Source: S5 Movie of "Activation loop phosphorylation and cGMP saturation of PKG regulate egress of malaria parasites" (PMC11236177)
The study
The authors conditionally replace PKG in blood-stage Plasmodium falciparum with versions whose known phosphorylation sites are mutated, and test how the parasites and the kinase behave. Earlier work showed that PKG activity is needed for egress, the exit of merozoites from the red blood cell.

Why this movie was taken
To examine two C-terminal kinase-domain mutants at the single-cell level. Isolated schizonts of line pkgS817A/S819A_S819A are filmed after rapamycin, which triggers one of two alternative DNA recombinations. Green (eGFP) marks parasites making the double mutant PKG S817A/S819A; red (mCherry) marks parasites making the single mutant PKG S819A. Each colour is fused to the mutant PKG itself. Single panel, fluorescence over grey transmitted light (DIC), no untreated control in view. Per the general methods, DIC was taken every 10 s for 30 min and fluorescence every 2 min; no clock is printed. The scale bar label is hard to read, probably 20 µm.

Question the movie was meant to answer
Do schizonts carrying either mutant PKG undergo egress during the recording, and do green and red cells differ?

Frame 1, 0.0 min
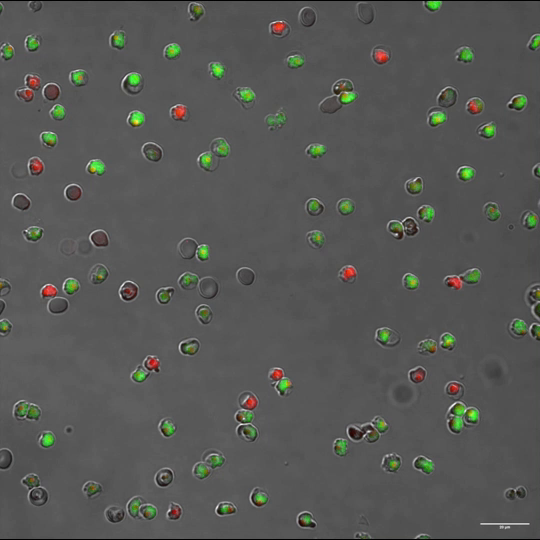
These are late blood-stage *P. falciparum* schizonts, in which one parasite has divided into many merozoites, enclosed by a parasitophorous vacuole membrane inside a host red cell. Earlier work shows that rising cGMP activates PKG, which mobilises calcium and triggers discharge of the protease SUB1. The vacuole then breaks down, the red cell membrane ruptures, and the merozoites scatter to invade new cells. The experiment asks whether PKG can still drive this sequence without S819 alone, or without both S817 and S819, two phosphorylation sites in the kinase domain.

Rapamycin has produced a mixed population: most parasites make the eGFP-tagged double mutant and a minority the mCherry-tagged single mutant, so both kinases are expressed late in the cycle. Small mCherry-channel spots inside many eGFP cells probably come from haemozoin or channel overlap rather than a second PKG. Smooth cells lacking clear tag signal are probably mostly uninfected red cells.

Nearly all schizonts of both genotypes still hold their PKG signal in a compact, often lumpy body, consistent with packed merozoites before egress. One faint, ragged eGFP cluster may already have ruptured or be degenerating. A single frame cannot show whether either mutant kinase is active.

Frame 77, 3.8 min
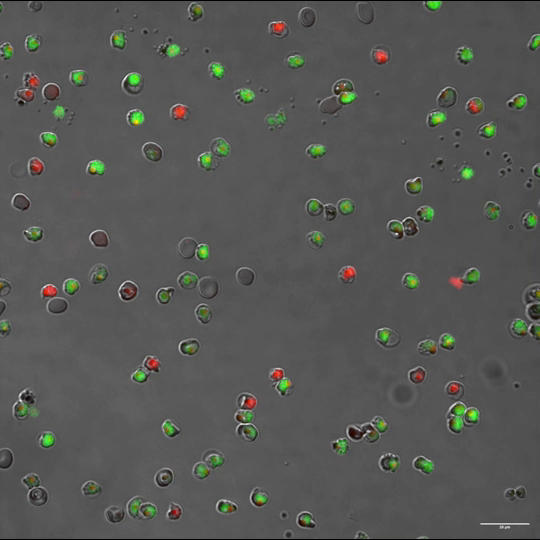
Some schizonts carrying the PKG S817A/S819A double mutant now complete egress, so losing both phosphorylation sites does not abolish the pathway. Three eGFP-tagged schizonts lose their compact outline and release small, separate merozoites that scatter nearby, at about 1.3, 1.5 and 2.0 min. Each goes from intact to open between successive DIC images, about 15 s apart. That abruptness fits sudden red cell membrane rupture after unseen upstream steps, probably PKG-driven calcium release and SUB1 discharge, and it argues against slow degeneration.

A fourth double mutant behaves differently: the pale lobe of host cell around it shrinks away between 3.0 and 3.3 min, but its merozoites stay together as a lumpy group, so losing the host outline and dispersing are separate steps.

Fluorescence lags behind DIC here, so eGFP patches left where schizonts burst are held-over images, not retained PKG. Likewise, one mCherry-tagged schizont is carried intact across the field within the first 3 min and lodges between two eGFP cells, leaving its signal behind; this is not egress.

No single mutant has clearly ruptured, although the upper cell of the clustered mCherry pair has become lumpy. With few mCherry cells and most eGFP cells still intact, genotypes cannot yet be compared.

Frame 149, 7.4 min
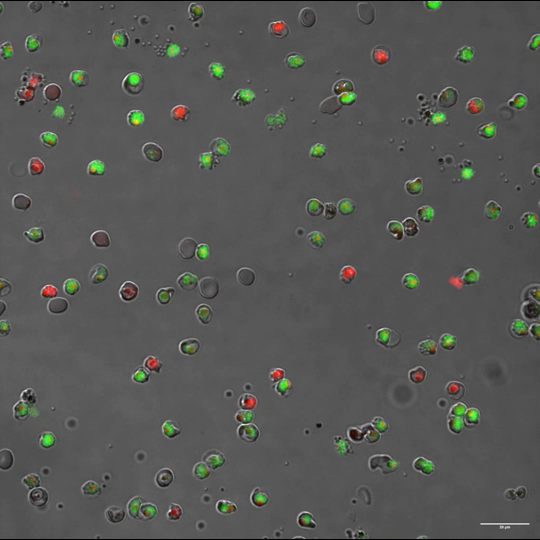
Egress continues one schizont at a time, and the single mutant PKG S819A now probably supports it too: the upper cell of the clustered mCherry-tagged pair loses its compact outline late in this interval, leaving separate merozoites around a blurred tag signal. With cells this crowded, that call is less secure than the eGFP events.

Among double mutants, one schizont near an unlabelled cell bursts between about 6.8 and 7.4 min. Another loosens by about 5.6 min, yet its merozoites stay loosely clustered nearly two minutes later. Rupture and dispersal can therefore separate, perhaps because merozoites stick to each other or to membrane remnants. A third shows merozoites around its edge.

One eGFP-associated host cell instead deforms over minutes, ending irregular with its signal at one end; this could be host-cell collapse and is not clear egress. Most schizonts of both genotypes remain intact, probably reflecting differing maturity, so rates still cannot be compared.

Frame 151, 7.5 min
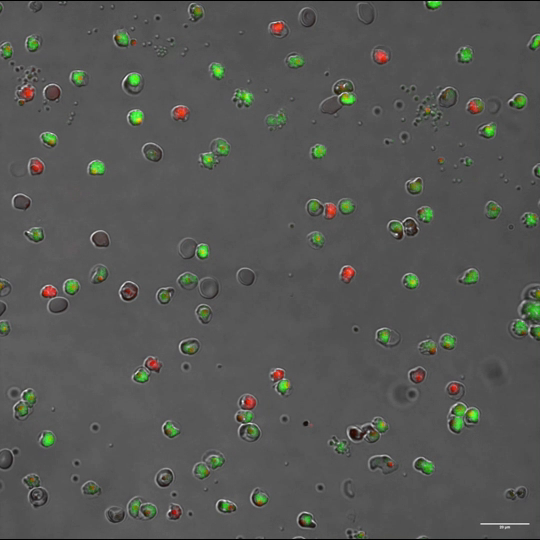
Little new egress happens in these few seconds, but the fluorescence refresh confirms earlier ruptures. Where double-mutant schizonts had burst, the compact eGFP patches are gone and faint eGFP sits on scattered merozoites, so their PKG is no longer held in one body. Small mCherry-channel spots remain at some of these sites, which supports haemozoin left in the residual body rather than single-mutant PKG.

Egress by PKG S819A looks more secure: the upper mCherry cell of the clustered pair has lost its concentrated signal and left a spread of merozoites, while its neighbour stays compact and tagged. The stranded mCherry patch has vanished, and mCherry now marks the cell lodged between two eGFP cells. That cell was followed drifting there in DIC, so it is the same, still unruptured schizont.

The double mutant with merozoites at its edge is now a rosette. It could have ruptured without dispersing, or be held in a pre-egress "flower" stage, in which other work describes a swollen vacuole and a shrunken host cell (PMC3564835). The deformed host cell has lost most of its eGFP while its mCherry-channel spot persists, so the tagged kinase has probably leaked or dispersed rather than simply left the focal plane.

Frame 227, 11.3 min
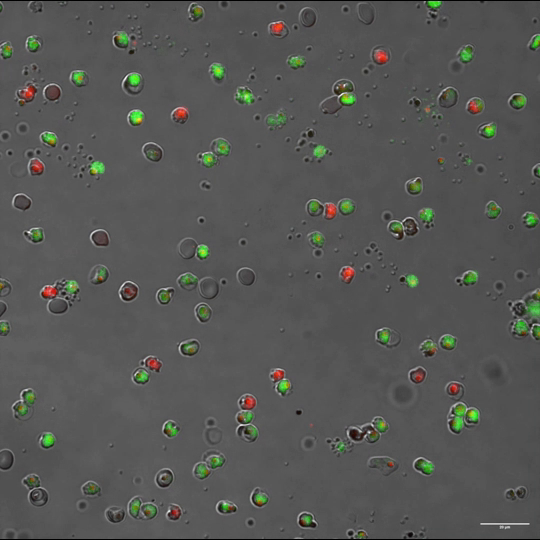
Egress of the PKG S817A/S819A double mutant speeds up: about six eGFP-tagged schizonts burst, starting with the crowded group at the edge of the field by about 8 min, then singly at about 9.0, 9.6, 10.3, 10.8 and 11.3 min. Each goes from intact to scattered between neighbouring images, so both phosphorylation sites seem dispensable for completing egress, although delays cannot be judged without a control. Several of the bursts throw merozoites mainly to one side at first, which could reflect where the red cell membrane opens, but drift could also contribute. The compact eGFP left at these sites is held-over signal.

No further PKG S819A schizont clearly ruptures. With so few mCherry-tagged cells, this does not establish a difference between genotypes.

The eGFP rosette remains clustered rather than dispersing, so rupture with slow dispersal is less secure than a stalled or incompletely opened state. The deformed host cell stays pale and thin while its outline slowly evens out, consistent with lost haemoglobin, flattening or both.

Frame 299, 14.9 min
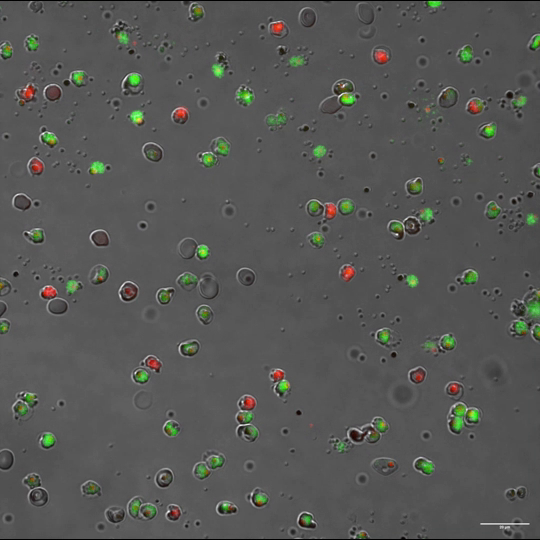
The PKG S817A/S819A double mutant keeps completing egress. About eight more eGFP-tagged schizonts burst: three in the upper part of the field between 11.6 and 11.8 min, two near 12.5 min, and three between 13.6 and 14.6 min. One burst surrounds its site with merozoites by 11.8 min, and most have moved off a minute later, so rupture is abrupt and dispersal follows over tens of seconds. Dark bodies left at some sites are probably haemozoin in the residual body. The eGFP patches are still images from about 7.5 min: they identify which schizont burst, but not where PKG is now.

No further PKG S819A schizont clearly ruptures, and about sixteen mCherry-tagged cells remain compact. With so few, and without maturity matching, this could be chance rather than slower signalling.

The eGFP rosette remains clustered, perhaps held by membrane. The deformed host cell has become a smooth oval, but it stays as pale as at 7.5 min, so its shape has relaxed without its contents visibly recovering. Haemoglobin loss through a leaky membrane, or simple flattening, both remain possible.

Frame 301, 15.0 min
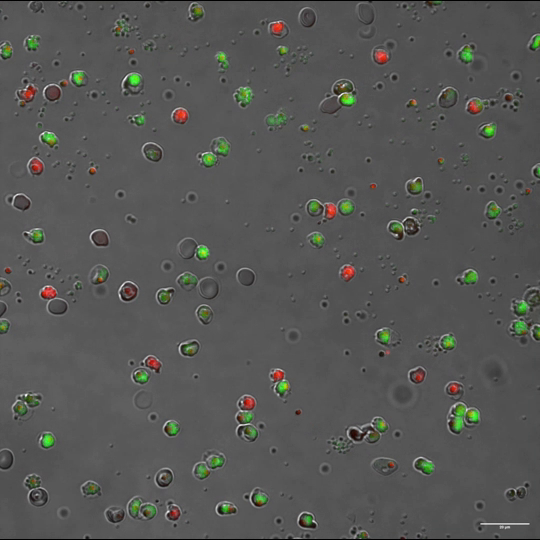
No clear new rupture occurs in these few seconds, but refreshed fluorescence confirms the double-mutant bursts since 7.5 min. Compact eGFP has gone from most of those sites, leaving faint eGFP on a few merozoites, so PKG S817A/S819A has left with the released parasites or been diluted below detection. Several sites keep only a dark body bearing mCherry-channel signal. Repeated across eGFP schizonts, this strengthens the view that the spots are haemozoin in residual bodies, probably autofluorescent, not single-mutant PKG.

Separation is not always complete: two sites near the top and one in the crowded group at the edge keep small eGFP-bearing clumps, probably merozoites still adhering. In the rosette, eGFP now reaches the peripheral merozoites, supporting loosening without dispersal.

The remaining PKG S819A schizonts keep concentrated mCherry, so no ruptures among them were hidden by the stale signal. Their small number and unmatched maturity still prevent a comparison of genotypes.

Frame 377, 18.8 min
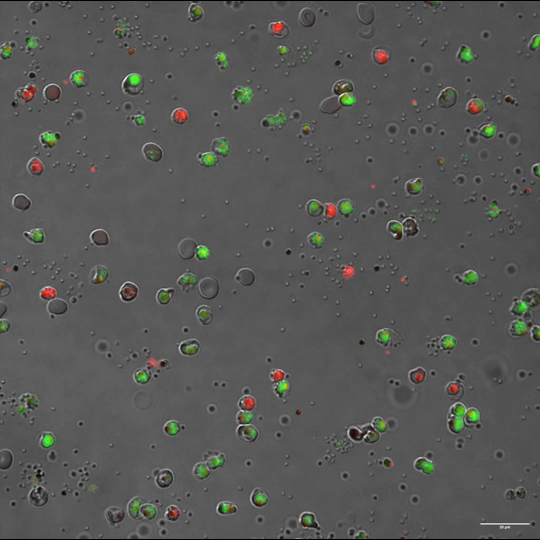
The single mutant PKG S819A now clearly supports egress: two mCherry-tagged schizonts burst, one beside an intact eGFP cell at about 17.2 min and an isolated one at about 17.9 min. Each was compact in the image about 15 s earlier, then scattered merozoites, leaving blurred, held-over mCherry. My earlier caution about this genotype can therefore be relaxed for egress itself, though not for its rate, since most mCherry schizonts remain intact.

Double mutants also continue. An eGFP schizont near the lower edge and one at the opposite side of the field burst by 17.0 min, and another near the upper edge by 17.8 min. A neighbour of the first takes a rounded, petal-like form from about 15.0 min, with merozoites distinct around its rim, and opens only at about 17.0 min. That resembles the pre-egress "flower" form of other work (PMC3564835), so lumpy clusters need not have ruptured yet. The main rosette still persists.

The flattened oval host cell ruptures at about 16.2 min, leaving merozoites and a dark body with mCherry-channel signal. Its earlier paling and loss of eGFP therefore came many minutes before rupture; in other work the red cell membrane is perforated shortly before egress (PMC5612957), but damage to this cell is equally possible.

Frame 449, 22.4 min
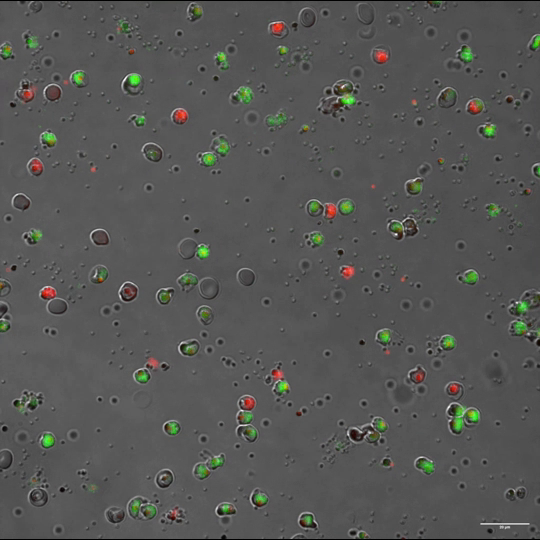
The single mutant PKG S819A produces two more egress events, so this genotype can complete the pathway repeatedly. An mCherry-tagged schizont touching an eGFP cell bursts at about 20.8–21.0 min, and another near the lower edge at about 21.5 min.

Among double mutants, one clearly bursts by 22.1 min in the upper part of the field, releasing merozoites onto the smooth, untagged red cell it touches. That red cell is still smooth at 22.1 min and turns dark and bumpy in the next image, about 15 s later. Contact is known to deform red cells, but merozoites lying on it also add to the bumpy look, and invasion is not resolved. Another untagged cell is touched at its rim by free merozoites for about a minute without lasting change, so contact alone does not always deform the cell.

At least two other eGFP-tagged schizonts draw in from an angular to a lumpy, rounded form with individual merozoites visible. They may be rounding up before rupture or already ruptured and clumped; their shape alone does not decide it.

Fluorescence is still held over from about 15 min, and unmatched maturity still prevents comparing rates.

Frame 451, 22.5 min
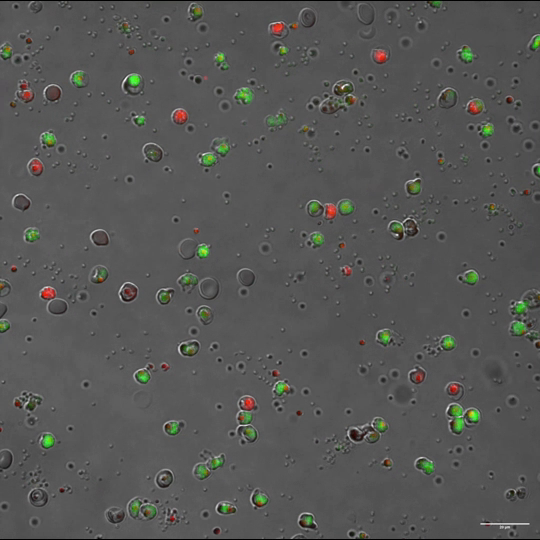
The refreshed fluorescence confirms egress by both genotypes since 15 min, with little clear new rupture in these few seconds. At several burst PKG S819A sites, compact mCherry has shrunk to small spots. One site keeps a brighter, lumpy mCherry clump, probably adhering merozoites, and another keeps speckles among loose merozoites. Several double-mutant sites have likewise lost their compact eGFP, leaving small mCherry-channel spots consistent with haemozoin.

The lumpy double-mutant clusters still hold eGFP, so their parasites remain together with their kinase. This fits either merozoites clumped after rupture or schizonts rounded up but not yet open; DIC alone does not show whether each host membrane is broken.

The eGFP schizont beside the suddenly bumpy red cell has lost its compact tag signal, confirming that it burst, and eGFP now sits on small bodies lying over or against that red cell, as expected for its released merozoites. The red cell is already a smoother oval, only about 15 s after it was bumpy, which supports brief merozoite-induced deformation; whether those parasites are attached or inside is unresolved. About twelve PKG S819A schizonts remain compact, still too few to compare rates.

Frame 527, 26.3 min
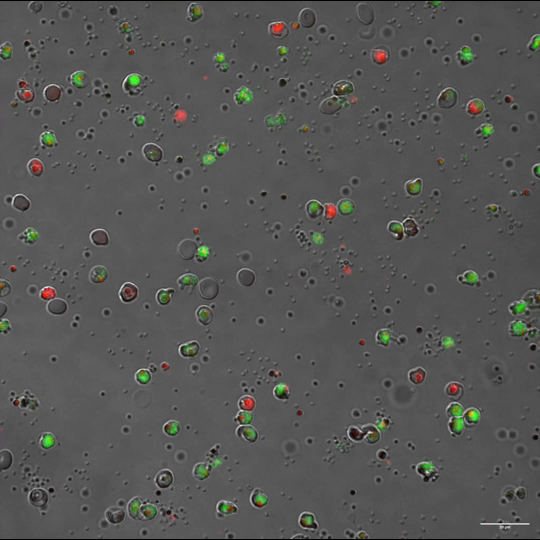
Both genotypes egress again. An isolated PKG S819A schizont is compact at 23.1 min, but by 23.8 min its merozoites lie mostly to one side, and over the next minute they spread among neighbouring cells. This adds another abrupt single-mutant egress. The blurred mCherry left behind is held-over signal.

At least four double-mutant schizonts also open. One of an upper touching pair and one near the lower edge burst by 23.8 min, one farther across the field by 24.4 min, and one below the row of three tagged cells by 25.0 min. This last one's merozoites remain bunched beside the site over a minute later, again separating rupture from dispersal. Dense dark bodies near some sites are probably haemozoin-filled residual bodies.

Other ragged eGFP clusters barely change, so adhesion, persistent membrane or incomplete egress fits them better than slow dispersal alone. The bumpy untagged red cell is now a smooth oval, supporting reversible deformation, though invasion remains unresolved.

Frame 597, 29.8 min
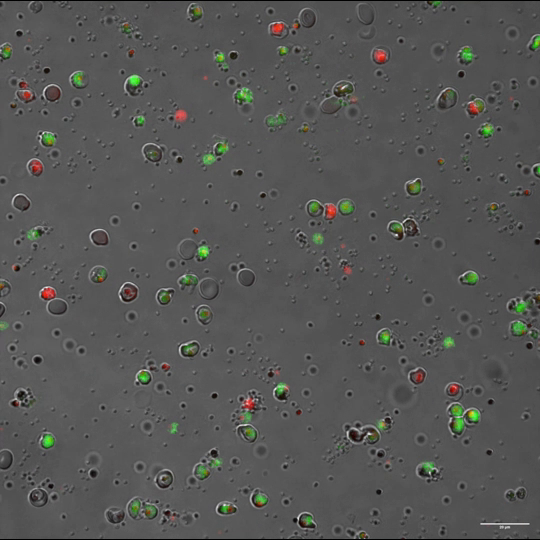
Egress continues in both genotypes to the end of the recording. In a touching stack, the middle double-mutant schizont bursts at about 28.0 min. The PKG S819A schizont pressed against it stays round and compact for more than 1.5 min, then is a scatter of merozoites by 29.8 min. Neighbours can thus rupture at separate times, consistent with each schizont following its own signalling clock, although a mechanical nudge cannot be excluded.

Another double mutant, intact at 26.8 min, has released its merozoites by 27.0 min, and most have left the site about a minute later. At the edge of the field, one eGFP-tagged schizont opens by about 26.6 min. A cluster that had been lumpy but stable since about 22.5 min also spreads from about 26.8 min. Its tight, round form for four minutes followed by opening fits a rounded-up pre-egress stage at least as well as delayed dispersal. The main rosette remains together.

At the very end, one round cell holding mCherry on one side and eGFP on the other becomes two-lobed, so its contents are beginning to separate.

Neither S819 alone nor S817 plus S819 phosphorylation is therefore essential for egress. Many schizonts of both genotypes remain intact, and without a control or matched maturity their rates cannot be compared.

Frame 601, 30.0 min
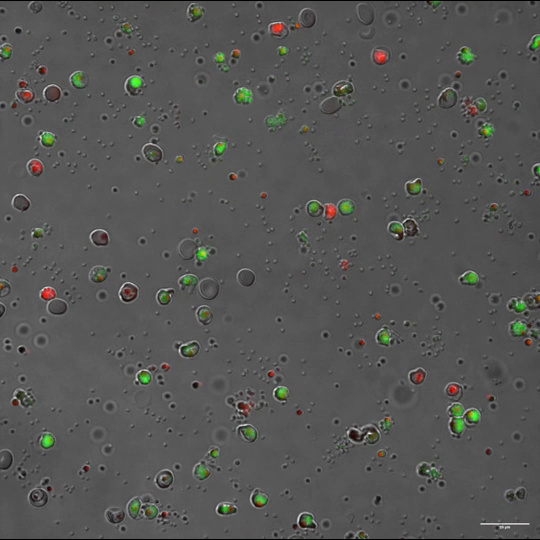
A PKG S819A parasite completes egress in the last seconds from what was probably a doubly infected red cell. Until about 29.6 min one smooth, round outline, the size of a single infected cell, enclosed an mCherry half and an eGFP half. It became two-lobed by 29.8 min, and by 30.0 min the mCherry half is a group of merozoites while the eGFP half stays as a compact, smooth-rimmed body. If both did share one host cell, PKG signalling and vacuole breakdown are timed within each parasite, not by the host; two tightly overlapping cells cannot be fully excluded.

Refreshed fluorescence confirms the earlier bursts. In the touching stack, the middle schizont's eGFP has gone and the mCherry has dimmed across a merozoite cluster. Compact signal has also left several other burst sites of both genotypes, while some small clumps keep tagged PKG, probably on adhering merozoites. Many free dark bodies now carry mCherry-channel signal, further supporting haemozoin autofluorescence. The main eGFP rosette remains unresolved.

Both mutant kinases thus remain compatible with egress. About nine mCherry schizonts and roughly forty eGFP ones have not visibly dispersed; immaturity or partial impairment could explain this, and the movie cannot separate them.

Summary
Mature schizonts hold many merozoites inside a vacuole within the red cell. In earlier work, cGMP-activated PKG mobilises calcium and triggers SUB1 release, after which the vacuole and then the host membrane rupture. Only the visible outcome appears here: tagged PKG is held in compact schizonts at 0 min, then rupture and scattering follow.

Double-mutant (eGFP) schizonts burst from about 1.3 min and continue throughout. Single-mutant (mCherry) schizonts rupture at about 7, 17.2, 17.9, 21, 21.5, 23.2, 29.7 and 30.0 min. Most ruptures fall between successive DIC images, about 15 s apart, whereas dispersal often takes a minute or more. (Times assume a 30 min recording; with 10 s between DIC images it would be nearer 20.) As merozoites leave, compact PKG signal disappears, leaving dark bodies with mCherry-channel signal, probably autofluorescent haemozoin. Events are scattered in time, and touching schizonts rupture separately, which fits individually timed parasites. Many of both genotypes remain intact at the end.

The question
Yes: schizonts carrying either mutant PKG undergo egress, so phosphorylation at S819, or at both S817 and S819, is not essential. The movie shows this clearly. Double-mutant bursts begin at 1.3–2.0 min and are confirmed by refreshed fluorescence at 7.5 and 15.0 min; single-mutant bursts are clear at 17–18 min and confirmed at 22.5 and 30.0 min.

The comparison is answered only partly. Rupture looks similar, and the proportions match: 8 of 17 mCherry and about 36 of 78 eGFP schizonts disperse. Seven of the eight mCherry bursts, but only about half the eGFP bursts, come after 15 min. With eight events this could be chance, and unmatched maturity and the lack of a control leave small differences in timing unresolved.

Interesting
1. A round cell holding one mCherry and one eGFP parasite releases only the mCherry merozoites at 30.0 min; the eGFP parasite stays compact. This is probably a doubly infected red cell, and would mean egress is timed within each parasite. I am fairly confident of the shared outline, less of the shared host. Membrane dyes and a longer recording would test it.

2. Some double mutants turn lumpy or rosette-like without dispersing. One loses its host-cell lobe at about 3 min and stays clustered to 30 min; another is lumpy from 22.5 min and opens at about 27 min. Some may be in the pre-egress "flower" form, which in other work lasts under 10 min (PMC3564835); the long-lived rosette could be trapped merozoites or adhesion. Vacuole and red cell membrane markers would separate these.

3. An untagged red cell turns dark and bumpy at 22.3 min, about 15 s after merozoites are released beside it, and is smooth again by about 23 min. This probably reflects merozoite contact, with or without invasion. Faster imaging and a later check for rings would tell.

4. One host cell pales and loses most of its eGFP by 7.5 min, then releases merozoites at about 16.2 min. A leaky host membrane long before rupture, or damage, could explain it; confidence is low. Imaging with vacuole and red cell membrane markers would test it.

